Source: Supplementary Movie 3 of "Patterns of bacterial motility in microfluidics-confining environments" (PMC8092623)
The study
The authors film individual swimming bacteria of five species, differing in size, shape and flagellar arrangement, in PDMS microfluidic structures of different geometry and tightness (open chambers, straight, angled and meandered channels), with no external flow or chemical gradient.

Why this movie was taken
It covers the angled-channel structures: straight parallel channels connected by side channels at set angles (0° to 150°). Channels are nominally 4 µm wide and 6 µm tall. Five labelled panels, left to right: Vibrio natriegens, Magnetococcus marinus MC-1, Vibrio fischeri, Pseudomonas putida, Escherichia coli. The medium is LB, or PBS for M. marinus. Coloured lines are representative tracks of single bacteria; the meaning of each colour is not stated for this movie. The imaging mode of each panel is not stated, and the panels differ in appearance. Each panel has its own blue clock, starting at 00:00 s; the last frame reads 00:28, 00:08, 00:04, 00:04 and 00:28 s, so the panels do not share one time base. No scale bar.

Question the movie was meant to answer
What paths do bacteria of each species take through channels with side exits at different angles, and do the species differ?

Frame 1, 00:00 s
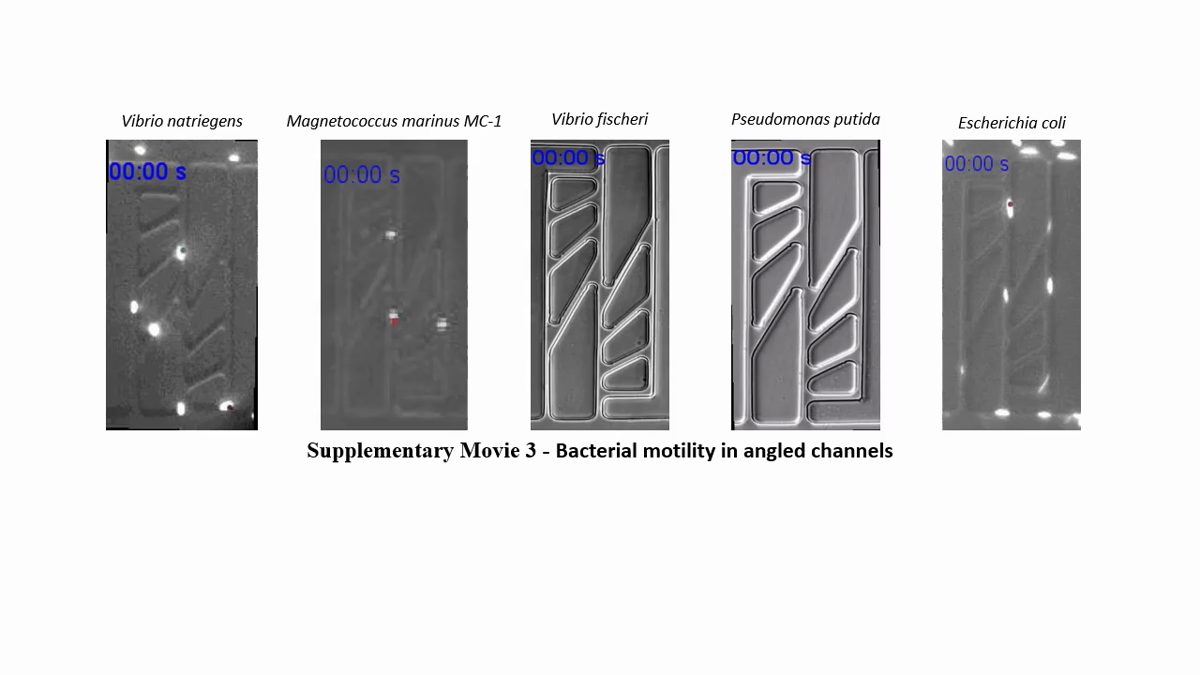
Five species of swimming bacteria are about to explore microscopic mazes in which straight channels offer side exits at different angles. Each cell pushes itself forward with rotary flagellar motors driven by ion flow across its membrane. From other work, *E. coli* bundles flagella spread over its body and tumbles when motors reverse; *P. putida* and *V. fischeri* swim with polar tufts, and *M. marinus* is a near-spherical coccus with two flagellar bundles. In a channel only a few cell lengths wide, steric contact and hydrodynamic drag tend to keep swimmers along walls, so a side opening tests whether a cell follows the wall round the corner, continues straight or turns back. With no imposed flow or gradient, directed paths should come mainly from propulsion, reorientation and wall contact.

At this moment the paths have barely begun. *V. natriegens* cells sit in the channels and near the side junctions, with track markers on two of them; one of three visible *M. marinus* cells is marked in the central channel. Several *E. coli* rods lie lengthwise along channels, consistent with wall alignment, while others occupy the end passages. No *V. fischeri* or *P. putida* cell can be picked out against the strongly contrasted walls. A single frame cannot separate swimming cells from stuck ones.

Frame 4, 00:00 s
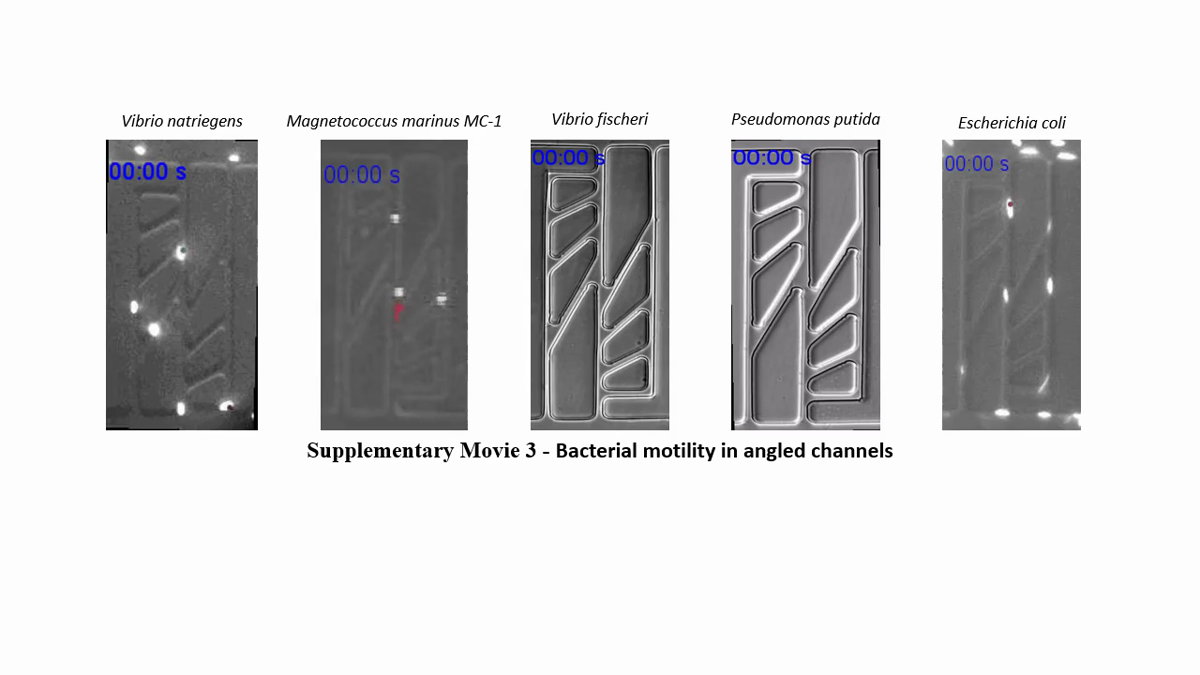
The *M. marinus* cells are swimming now: all three advance along their straight channels in the same direction, toward the clock end, within the first second. The marked cell climbs the central channel in small forward steps, with a short, slightly crooked track trailing behind it, and does not enter a side exit. The unmarked cell ahead of it keeps pace only partly, moving a little less, while the third runs in the outer channel.

Two flagellar bundles probably drive this steady thrust. The shared direction is notable: in other work, MC-1's magnetosome chain aligns cells with a magnetic field, so even the geomagnetic field could bias them. Residual fluid drift could also carry all three together, although their unequal displacements do not point to perfectly uniform transport.

*V. natriegens* and *E. coli* show no clear displacement, and *V. fischeri* and *P. putida* still reveal no identifiable swimmer. Because the panels run on different clocks, this is not evidence that those species are slower.

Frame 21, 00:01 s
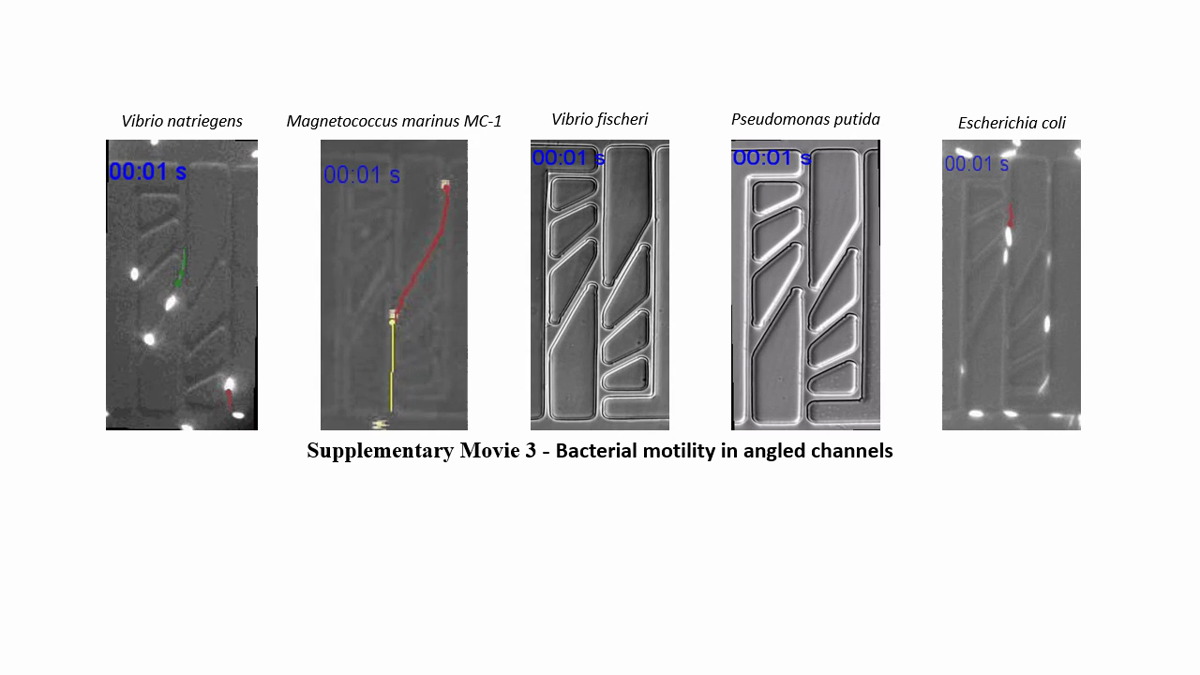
The *M. marinus* cells are now splitting at a junction. The marked swimmer leaves the central channel through an angled passage, crosses into the outer channel and turns along it toward the clock end. The cell ahead of it had gone straight on and out, and a newly tracked follower has swum straight up to the same junction. The marked cell takes a shallow, forward-leaning exit without visibly stopping or reversing, so wall contact could have redirected it with little reorientation by its flagella. All still head the same way, so magnetic alignment remains plausible and drift is not excluded.

*V. natriegens* and *E. coli* are now clearly swimming. One *V. natriegens* runs along the central channel and veers toward an angled passage while another enters the outer channel oppositely. Two *E. coli* approach each other in one channel, lengthwise. Opposed motion argues against uniform flow carrying them. *V. fischeri* and *P. putida* still show no identifiable swimmer.

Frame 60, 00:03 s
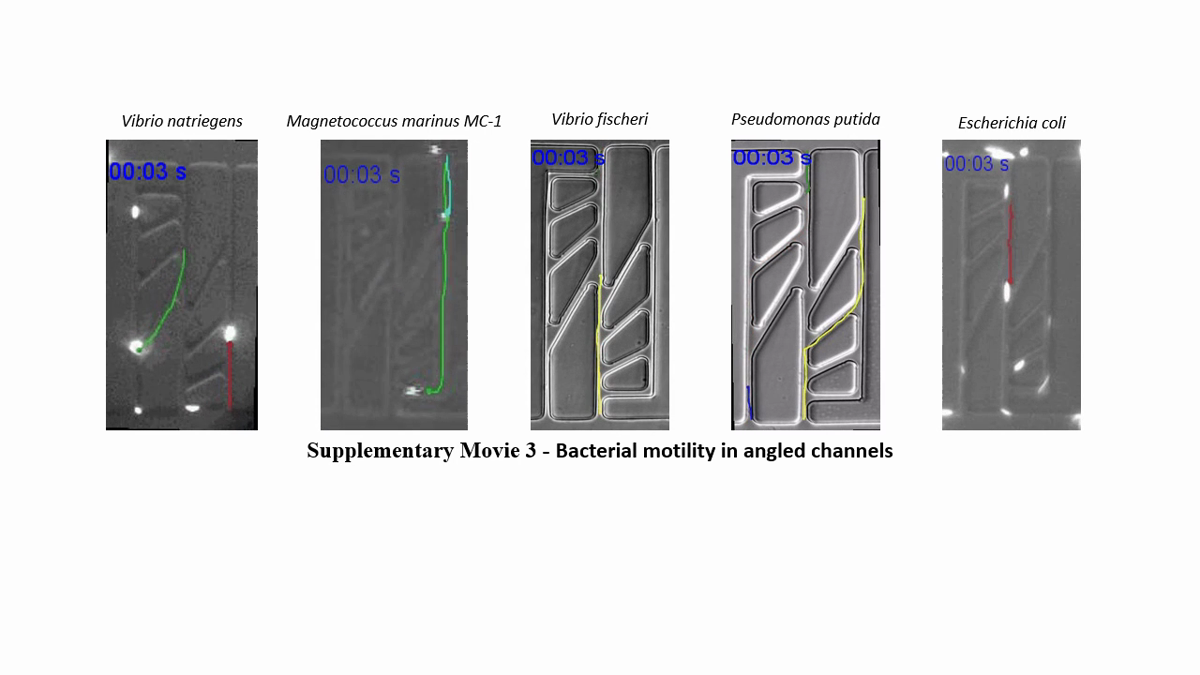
*V. fischeri* and *P. putida* are now visibly swimming, chiefly through their tracks, and they take different routes. One *V. fischeri* runs straight down the central channel past every exit, and another enters from the far end. Two *P. putida* travelling in opposite directions each follow a forward-leaning side passage into an outer channel and keep their heading. Shallow exits probably need only a small wall-guided turn, but one or two cells cannot establish a species preference.

The tracked *M. marinus* follower ignores the junction and swims straight on. Another then runs the opposite way down the outer channel and rounds its end corner, with a second following. This return traffic weakens my earlier suggestion of drift or a fixed magnetic bias.

The *V. natriegens* cell clears its angled passage but stalls against another cell at the outer wall. The two central *E. coli* squeeze past each other, while a third, untracked rod turns out of the outer channel and slides into a forward-leaning passage toward the central channel. So this long rod can already leave a straight channel with a modest turn. By its own clock, the tracked *E. coli* covers far less distance than *P. putida*.

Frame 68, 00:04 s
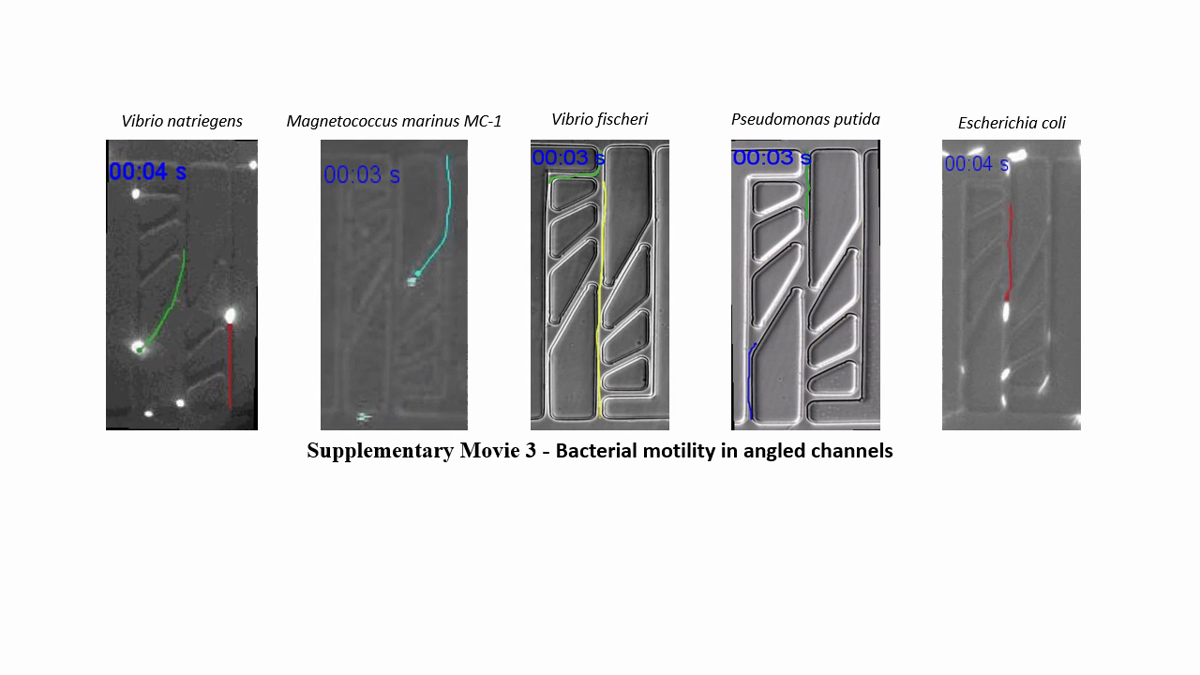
Two *M. marinus* cells are splitting up despite following the same outer channel in the same direction. The leader stays straight to the end and rounds the corner, while the tracked follower turns into a shallow, forward-leaning passage and swims toward the central channel. The geometry permits both routes, so small differences in approach angle or which wall each cell touches probably decide the outcome.

One *V. fischeri* runs almost the whole central channel past every exit, whereas another, entering from the clock end, turns sharply into the transverse passage and reaches the outer channel's corner. The first probably keeps its heading along a wall; the second shows that this species is not confined to straight paths. In *P. putida*, one cell continues along the central channel while another advances oppositely along an outer channel.

The tracked *V. natriegens* by the wall remains stalled, perhaps stuck, but others keep moving, so this is not general loss of motility; one of them reaches the clock-end corner of the same outer channel. The tracked *E. coli* continues slowly and lengthwise without reversing, and the untracked rod completes its angled passage into the central channel ahead of it.

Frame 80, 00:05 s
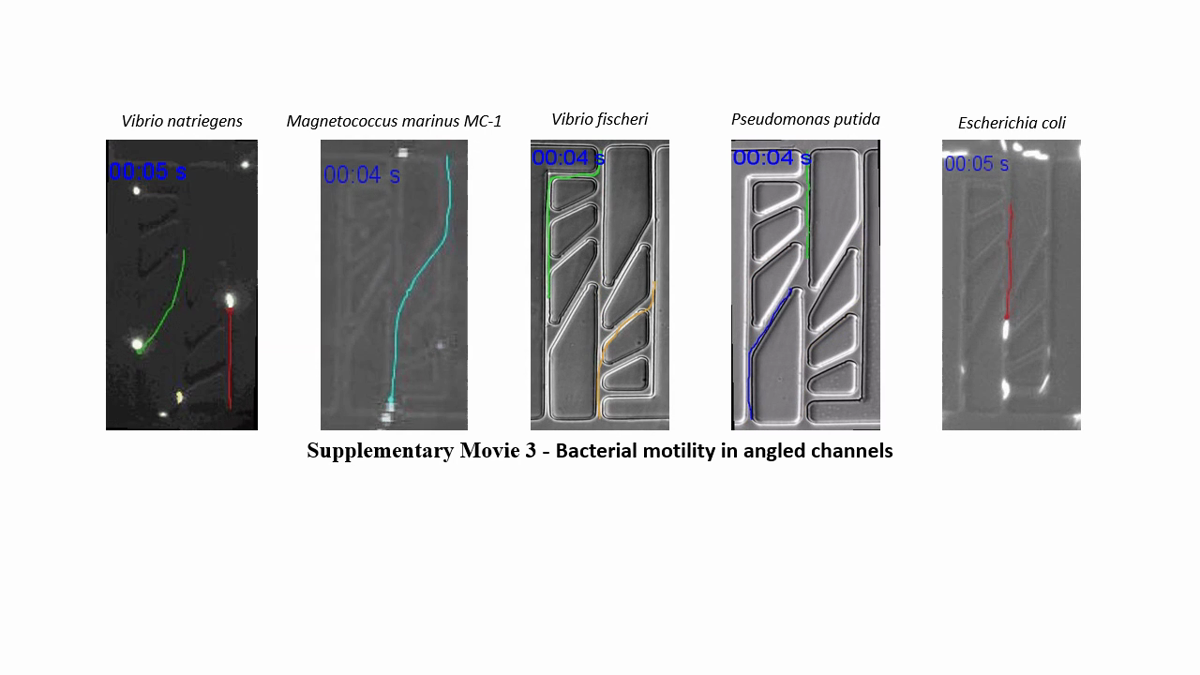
Channel geometry seems to be doing much of the steering, because cells accept side exits that need only a small turn. The tracked *M. marinus* leaves its angled passage, bends into the central channel and runs to the far end without pausing. A newly tracked *V. fischeri* enters from that end, bypasses lower exits and takes a forward-leaning passage into an outer channel. The other *V. fischeri* rounds the corner from the transverse passage into the outer channel. Its two right-angle turns cancel, so it has changed lane but keeps its original heading, and it then passes openings that lean backward for it. Continuous thrust along the walls would suffice for this, although the motors cannot be seen.

One *P. putida* crosses a forward-leaning passage to the central junction, covering roughly twice the distance of the cell approaching along the central channel. Speed therefore varies between cells within this species.

The tracked *V. natriegens* remains stalled while another creeps along the opposite outer channel. A third, which had climbed the outer channel, stops at its clock-end corner and does not make the turn that *V. fischeri* makes at the same corner of its own chip. Contact with two walls, or adhesion, could hold it there. The tracked *E. coli* still advances slowly and lengthwise.

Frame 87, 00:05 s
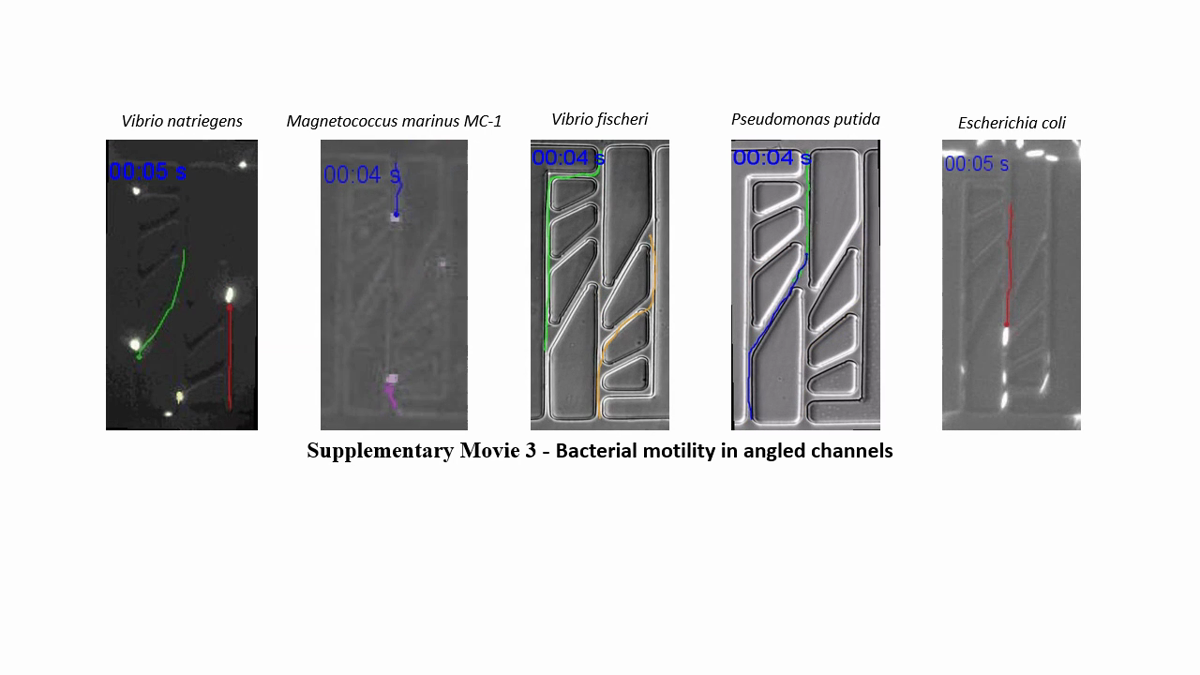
Two *M. marinus* now swim head-on toward each other, having entered the central channel from opposite ends. The one from the clock end covers about 1.6 times the distance of its counterpart and makes a brief sideways jog before straightening. An unmarked third cell runs faster still up the outer channel toward the clock end. Opposed headings in one channel rule out uniform flow as the main driver and further weaken a common magnetic bias. The jog may be a wall contact, or the wobble of a small coccus that leaves it more room than a long rod.

In *P. putida*, the two tracks meet and overlap at the mouth of the angled passage, and the cell leaving it bends into the central channel. The encounter does not visibly block it.

Both *V. fischeri* keep following outer channels, one reaching the next junction. *V. natriegens* barely moves. The tracked *E. coli* advances slowly, with other rods lined up lengthwise ahead of it.

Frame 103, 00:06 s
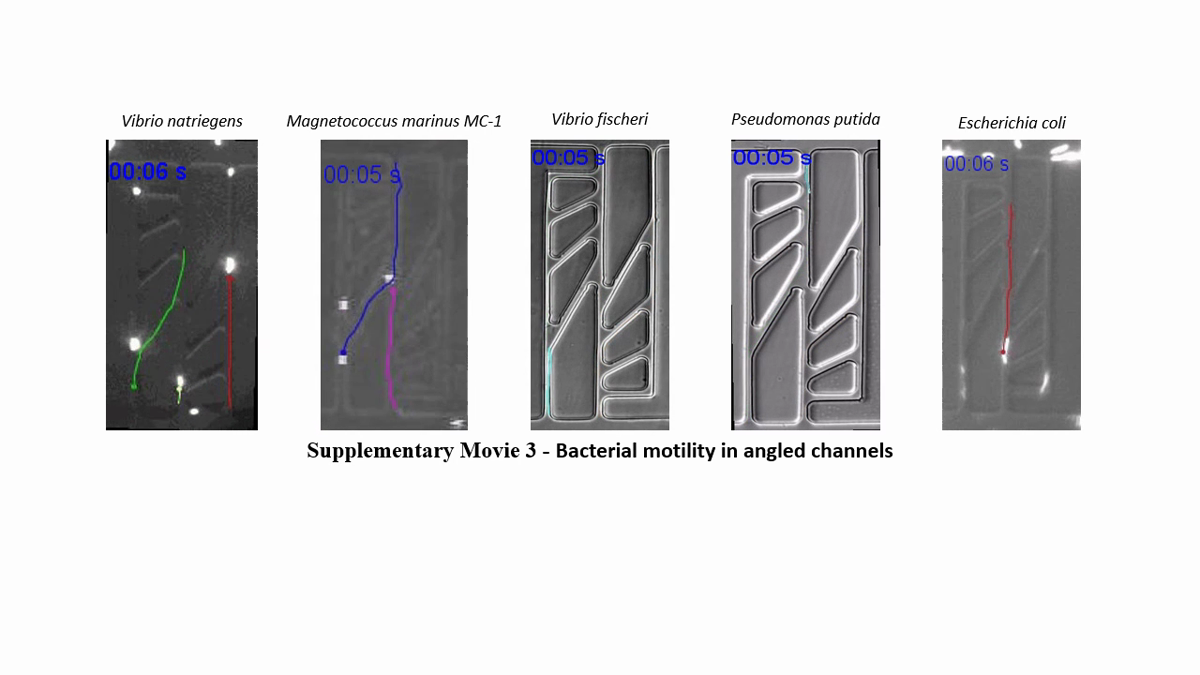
The head-on *M. marinus* pair avoids a collision because the junction offers a second route. The cell from the clock end turns into a forward-leaning passage and reaches the outer channel without a visible pause, while its slower counterpart keeps straight to the junction. In the outer channel, the first cell passes an unmarked swimmer going the opposite way, and both keep their headings. Wall contact at the junction corner probably turned it, although hydrodynamic interaction with the approaching cell could have contributed.

The two *P. putida* complete an exchange of routes: the cell that left the angled passage continues up the central channel, and its counterpart goes down the passage just vacated and along the outer channel. Both turns lean forward.

The stalled *V. natriegens* pair still shares one bright image that hardly moves; the drawn track runs ahead along the outer wall, but no cell goes with it. Adhesion, or two cells pressing against each other and the wall, could explain the stall. The cell in the clock-end corner has not moved either, while two others creep toward the clock end.

The *V. fischeri* tracks have been replaced by a short new one, too brief to show a route choice. The tracked *E. coli* halts as it comes up against a smaller rod swimming toward it.

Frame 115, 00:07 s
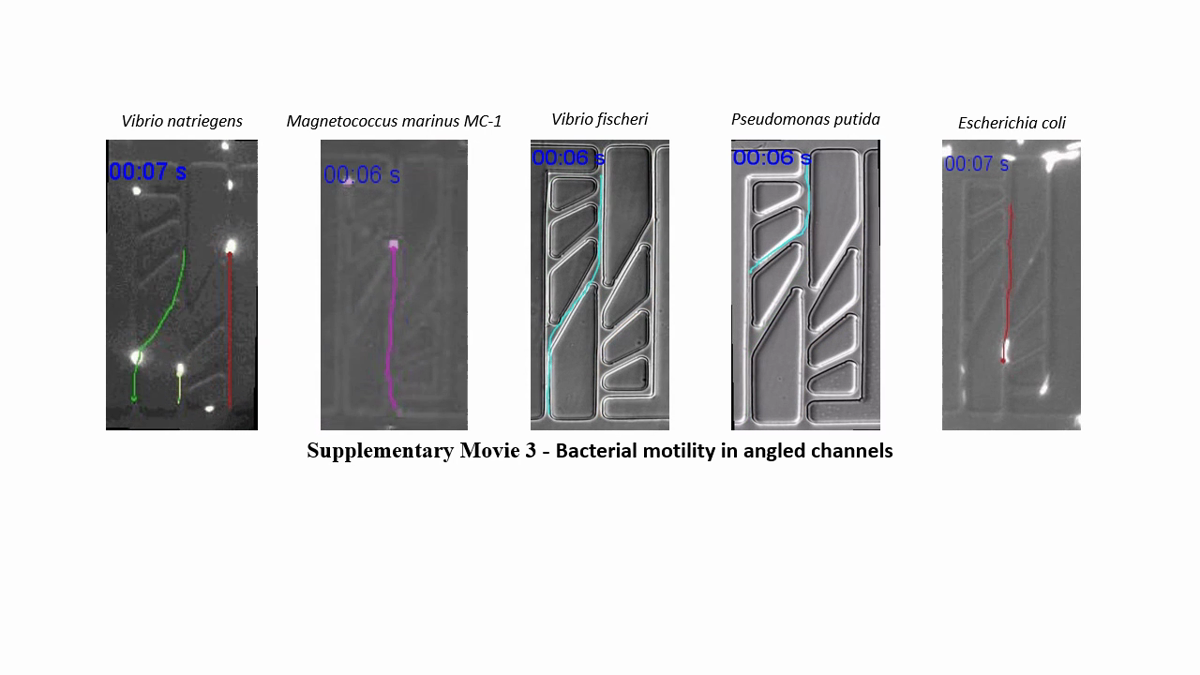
A junction can cost a swimmer its speed as well as redirect it. The tracked *M. marinus* passes straight through, then slows abruptly to a crawl, while an unmarked cell in the outer channel keeps a much faster pace until it meets the clock-end corner and starts round it. Both swim in the same chip, so the slowdown is local to that cell, probably wall friction, transient adhesion or a change in flagellar thrust.

The *V. fischeri* cell completes its route: outer channel, shallow forward-leaning passage, central channel, then the clock end, with no pause visible. The *P. putida* cell bypasses more transverse exits but takes the next, turning roughly 50° into the outer channel. So shallow exits are not the only ones used, although the turn is still forward.

The stalled *V. natriegens* image now comes free and slides along the outer wall in the tracked cell's direction, so the hold was temporary, unlike that of the cell still in the corner. Two others creep toward the clock end. The tracked *E. coli* stays halted alongside the rod it met, neither yet getting past.

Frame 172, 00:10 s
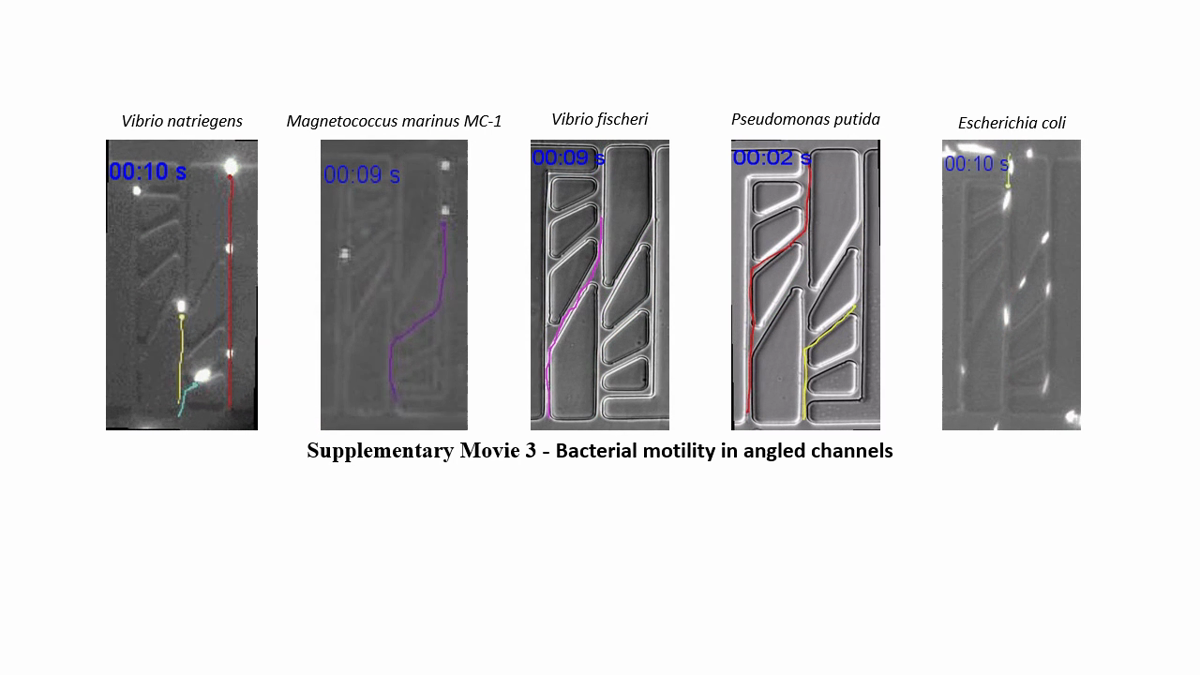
Swimmers now turn back as well as forward. An *M. marinus* that rounded the clock-end corner crosses the transverse passage to the central channel, meets the marked cell coming up, lingers for a few frames, then swims back through the same passage and down the outer channel. Walls alone would have led it on, so an active reorientation or a nudge from the oncoming cell is likely; in free MC-1 reorientations take under 5 ms (PMC7010408). The marked cell, up to speed again, reaches the channel's end, and another takes a forward-leaning passage and resumes its heading.

One tracked *V. fischeri* runs down the central channel just past the junction, stops short and swims up a passage that leans back toward its origin, a turn of about 150°.

The tracked *E. coli*, held about 1.5 s beside the oncoming rod, backs up, dips into a side opening and heads for the clock end; the smaller rod passes it and takes the shallow passage. In crowded swarms *E. coli* escapes jams by similar reversals (PMC7326100).

In *V. natriegens*, a cell meets a smaller one head-on in the outer channel and passes it on the way to the clock end. Another climbs the central channel past its lower exits, and a newcomer turns into the first passage. The cell freed earlier leaves, but the corner cell stays. Two *P. putida* take forward exits, but their clock has restarted, so this may be a replay.

